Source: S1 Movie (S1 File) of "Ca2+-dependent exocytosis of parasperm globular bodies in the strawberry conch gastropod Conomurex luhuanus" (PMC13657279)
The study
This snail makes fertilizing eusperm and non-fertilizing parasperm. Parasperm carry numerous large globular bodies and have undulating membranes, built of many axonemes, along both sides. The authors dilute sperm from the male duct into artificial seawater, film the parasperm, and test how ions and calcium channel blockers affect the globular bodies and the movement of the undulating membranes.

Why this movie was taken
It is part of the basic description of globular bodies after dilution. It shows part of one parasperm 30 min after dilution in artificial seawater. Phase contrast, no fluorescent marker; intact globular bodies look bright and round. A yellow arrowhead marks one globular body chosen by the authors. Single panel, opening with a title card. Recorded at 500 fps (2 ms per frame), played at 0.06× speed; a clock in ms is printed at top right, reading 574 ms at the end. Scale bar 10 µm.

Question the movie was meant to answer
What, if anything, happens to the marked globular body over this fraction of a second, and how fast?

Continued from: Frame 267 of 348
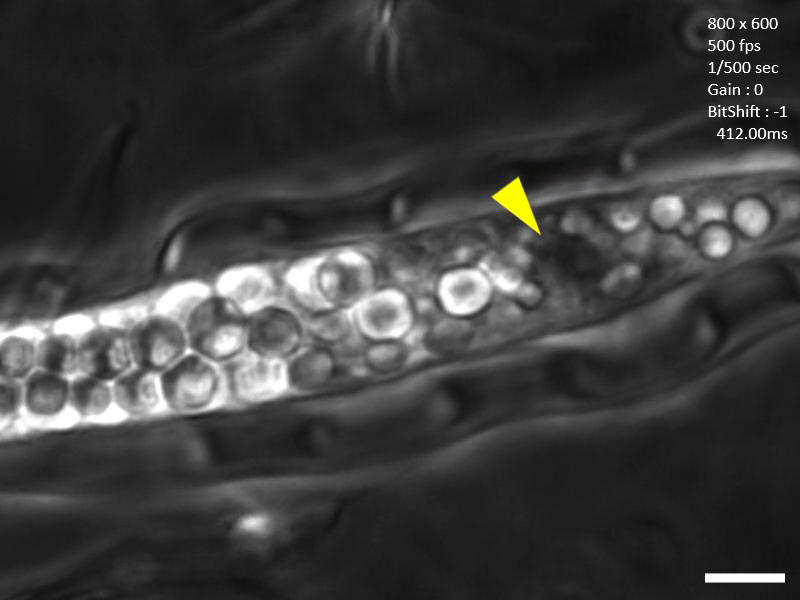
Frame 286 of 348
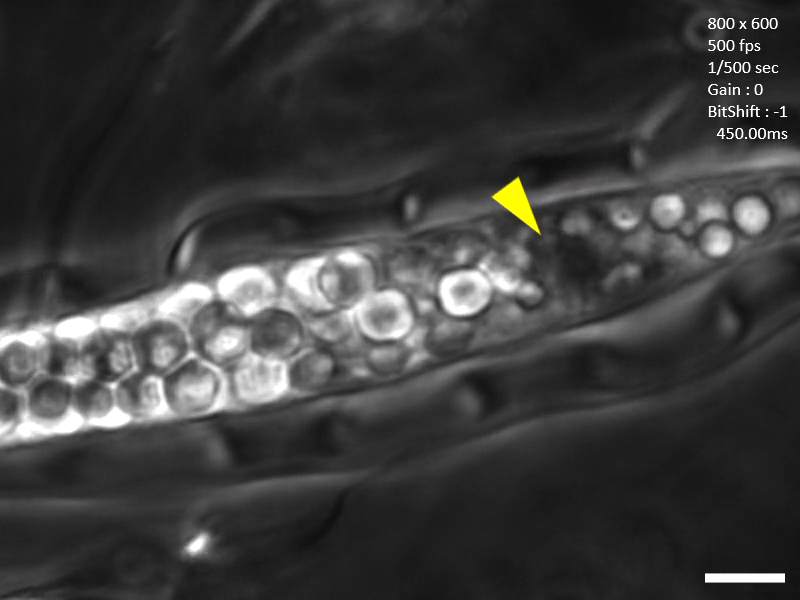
The marked globular body's discharge now looks essentially complete. Its dark, ill-defined patch persists from 412 to 450 ms, without re-forming a bright core or rim. The cell has no obvious dent there, so the emptied compartment may remain fluid-filled, although collapse within the cell's depth would not show. The small bodies on the sparse side of the patch shift slightly and lose definition, perhaps as the surrounding cytoplasm relaxes, but a small tilt or focus change could do the same. The other bright bodies and the polygonal contacts of the packed ones persist, so discharge has not spread.

Both membranes still drive bends toward the sparse end, about 3 to 4 µm on the far flank (75 to 105 µm/s) and 1 to 2 µm on the near one (30 to 50 µm/s). The rocking rod nearby keeps its 24 ms cycle but wanders to and fro by a few micrometres without travelling away, as a eusperm might if it were beating while held in place.

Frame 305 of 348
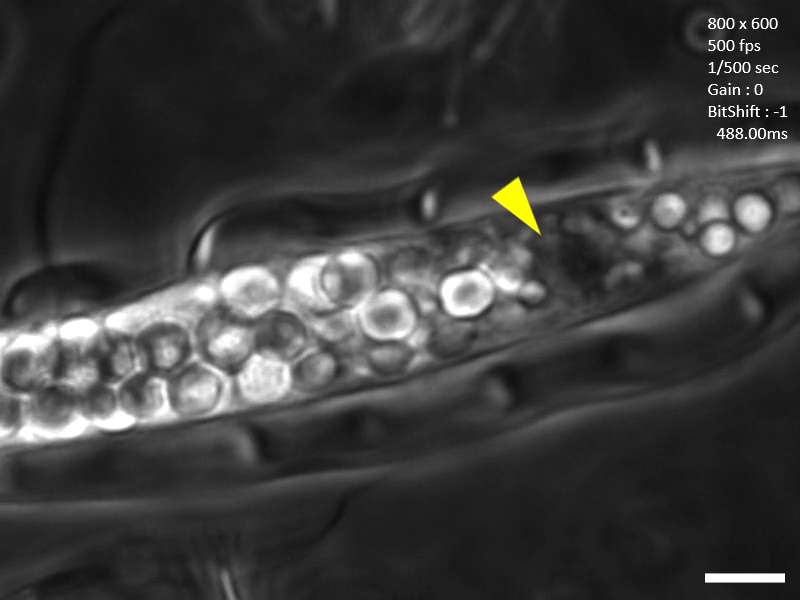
The emptied site of the marked globular body stays stable through 488 ms, remaining a dark, grainy patch with no bright core re-forming. With no recovery for about 75 ms after contrast was lost, a brief optical fluctuation is unlikely and lasting loss or dilution of the contents fits better. The cell margin alongside still shows no dent or plume, so exocytosis and internal rupture remain unseparated. The intact neighbours stay bright, and no second body discharges.

Both membranes keep carrying bends toward the sparse end: about 3 to 4 µm in 38 ms on the far flank (80 to 100 µm/s) and 2 to 2.5 µm on the near one (50 to 65 µm/s), where the pace has picked up slightly. Beside the packed bodies a dome sharpens on the near flank, probably the next bend. The globular bodies shift about 0.2 to 0.4 µm with the waves, weakening my earlier suggestion of reaction thrust and favouring drift.

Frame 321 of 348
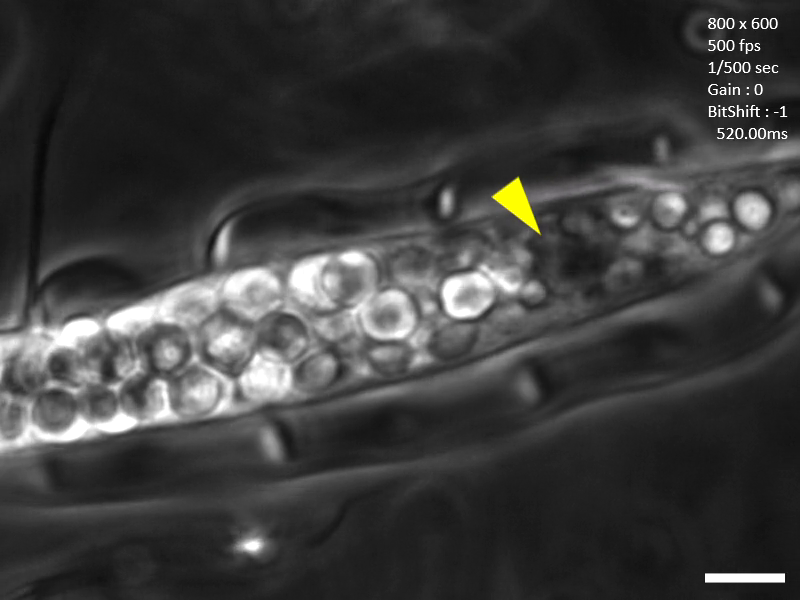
The marked globular body's site remains emptied through 520 ms: the patch stays dark and grainy, with no bright core returning. A small rounded body beside it becomes clearer, possibly as cytoplasm settles, though a slight focus shift could do this. From about 494 ms a short pale streak also appears beside the patch, fades and returns at about 512 ms. So brief a brightening is not refilling; it is probably a flagellum beating over the cell.

The nearby bright bodies remain intact. At the packed end, a bright body at the near margin fades and a dark, round one beside it sharpens. This could be a second body losing its contents, but the same stretch was also blurred when the previous near-flank dome passed it early in the recording. A travelling bend and a filament lying over these bodies therefore explain it better.

The new dome advances about 4 µm toward the sparse end, confirming it as a travelling bend. It outpaces the near-flank bends ahead (about 2.1 µm, roughly 65 to 70 µm/s), so the wave slows as it travels or its spacing is tightening. Far-flank bends advance about 4 µm (about 120 µm/s), so both membranes remain active well after discharge.

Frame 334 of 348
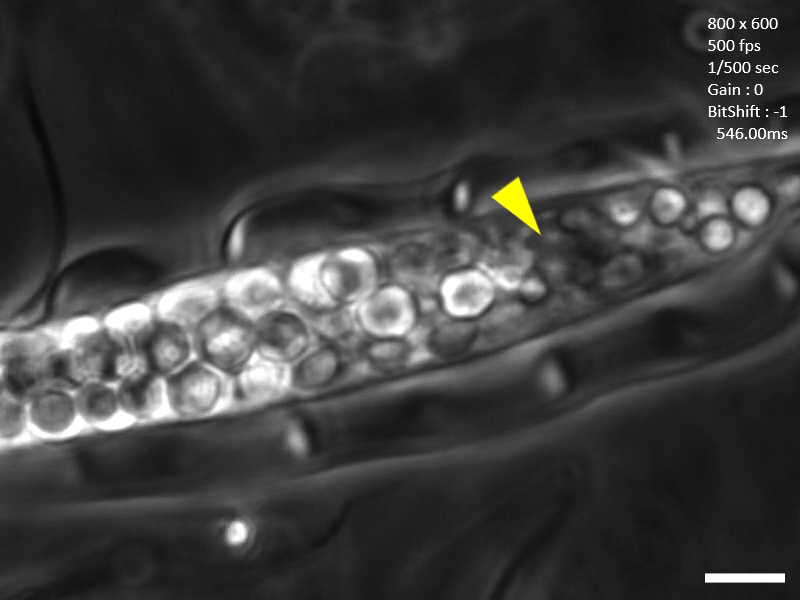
The marked globular body's site stays emptied through 546 ms. The bright core is still absent about 135 ms after the loss looked complete, so refilling is not occurring on this timescale. The pale streak crosses the site again near 524 and 540 ms, swinging between the patch and the far margin within milliseconds, and the patch looks lighter and more mottled while it does. The repeated sweeping fits a eusperm beating against the parasperm better than content leaving the spent compartment. A small body on the sparse side gains a clearer outline, perhaps as cytoplasm settles or focus shifts. The bright neighbours remain intact.

At the packed end, the dark round body that had sharpened now blurs, while a small polygonal body beside it becomes crisper. These opposing changes are not the sustained loss seen in the marked body, so a second discharge remains unproven.

Both membranes quicken slightly: bends advance about 3.3 µm in 26 ms on the far flank (roughly 130 µm/s) and 1.7 to 1.9 µm on the near one (65 to 75 µm/s). The dome now travels at about the speed of the near-flank bends ahead, so its earlier lead was temporary.

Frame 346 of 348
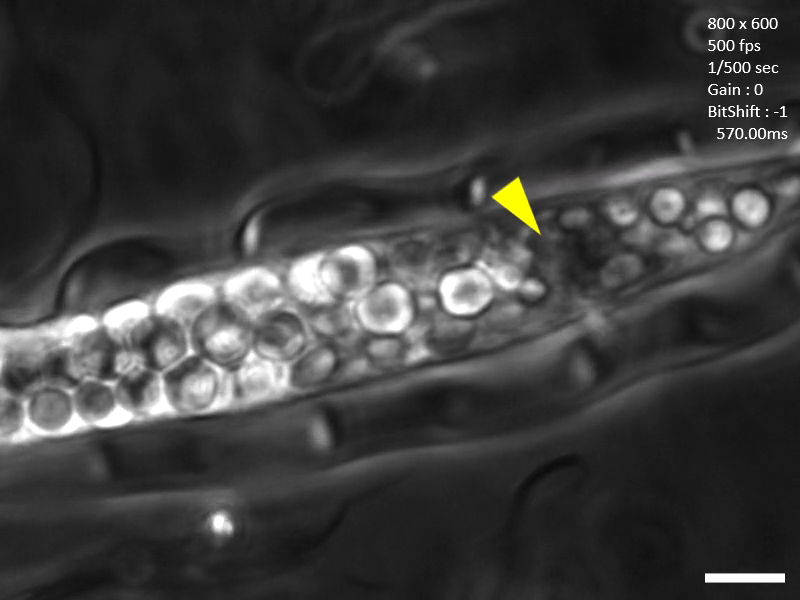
The parasperm ends the recording with one globular body lost and its motility intact. The marked body's site stays dark and grainy at 570 ms, with no bright core about 160 ms after it vanished, so a release or dilution that took roughly 120 to 140 ms was not reversed. The pale streak crosses the site near 556 ms and lies at the far margin beside it at 570 ms. It began long after the loss and returns every 15 to 20 ms, so it is probably a beating eusperm and not escaping content. Other bright bodies persist and the packed ones keep their contacts, so no second discharge is established. This local, swelling loss fits exocytosis, but without a visible pore the movie cannot exclude internal rupture.

The far membrane quickens, its bends advancing about 4 µm in 24 ms (roughly 160 µm/s), while near-flank bends advance 1.7 to 2 µm (70 to 85 µm/s). The presumed eusperm beside the cell completes one more 24 ms rocking cycle in place.

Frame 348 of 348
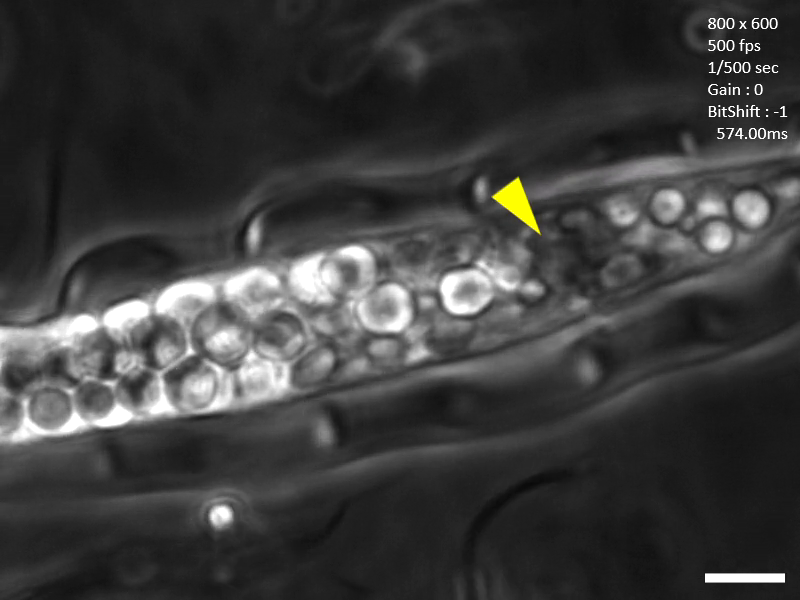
The parasperm does not visibly change its globular bodies in these last 4 ms. The marked body's site stays dark and grainy at 574 ms, and the intact neighbours stay bright. The pale streak swings from the far margin back over the cell within 4 ms, while separate filaments on both sides of the cell straighten or change curvature just as quickly. Moving back inward supports reading the streak as a beating flagellum or sperm head, probably of a eusperm, and not a plume of released content.

Both membranes still advance their bends toward the sparse end, by about 0.4 µm on the far flank and 0.2 µm on the near one, too short a span to judge any change in pace.

Overall, one body held its contents for about 268 ms, then lost them over roughly 120 to 140 ms with swelling and a sweep from one side, and did not recover. This is consistent with exocytosis, but the fusion site was never seen, and the trigger, including any role for calcium, must come from the ion and blocker experiments.

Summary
The parasperm stores dense material in globular bodies and beats a multi-axoneme undulating membrane along each side. Thirty minutes after dilution in seawater, the marked body, about 7 by 6 µm, stayed bright and sharply bounded until about 268 ms. Shading then spread on one side, reaching the rim by 278 ms; the opposite side visibly dimmed from about 286 ms. Half of the body's contrast was gone by about 314 ms, as the dark sector swept across and the body widened to roughly 8 by 7 µm. It left mottled grey at 368 ms and a dark, ill-defined patch by 404 to 412 ms. No bright core returned by 574 ms. Its contents were probably hydrating and dispersing, as mucin granules do after fusion in other cells.

Nearby bright bodies stayed intact and no second discharge was established, so the loss was local rather than general lysis. Both membranes carried bends from the packed end toward the sparse end throughout, so axonemal motility continued before, during and after the loss. The packed end is anterior in this species, and such waves are usual in cells trapped on glass (PMC9271582).

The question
The marked globular body abruptly and lastingly lost its refractile contents while swelling. First shading to near-complete loss took about 120 to 140 ms (268 to between 390 and 412 ms), and the first sector lost half its contrast within about 25 ms. The movie answers what happened optically, and how fast, clearly. Frame 116 shows the intact body, 199 to 209 the onset, 224 and 245 the spreading loss, 267 its near-completion, and 286 to 348 its persistence. It answers only partly whether this was exocytosis: swelling and one-sided loss fit fusion, but no pore or plume was seen, so internal rupture remains possible. One event cannot identify the trigger or give a typical duration.

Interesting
1. The marked body lost contrast from one side, from the start, while swelling. Water may enter through a single pore and hydrate condensed contents. I am confident of the asymmetry, moderately of swelling, and unsure of a pore. An impermeant fluorescent dye outside the cell, with a membrane dye, would show whether and where the compartment opens; raising external osmolarity would test swelling.

2. The two membranes differed in wavelength (about 33 µm on the far flank against 20 to 29 µm) and in beat period (about 300 ms against 410 to 420 ms), and their speeds varied separately. Each axoneme row may coordinate its own wave. I am moderately confident, given fewer than two beat cycles. Longer recordings with phase tracking, and local laser damage to one membrane, would test coupling.

3. One body discharged while its neighbours held and beating continued. Release may be controlled body by body, without a cell-wide signal that stops motility. The observation is firm for this event, but the mechanism is a guess; a filament was sweeping the near flank about 10 µm away at onset, so even a mechanical trigger is open. Fast calcium imaging alongside phase contrast over many events could separate local from global triggers.

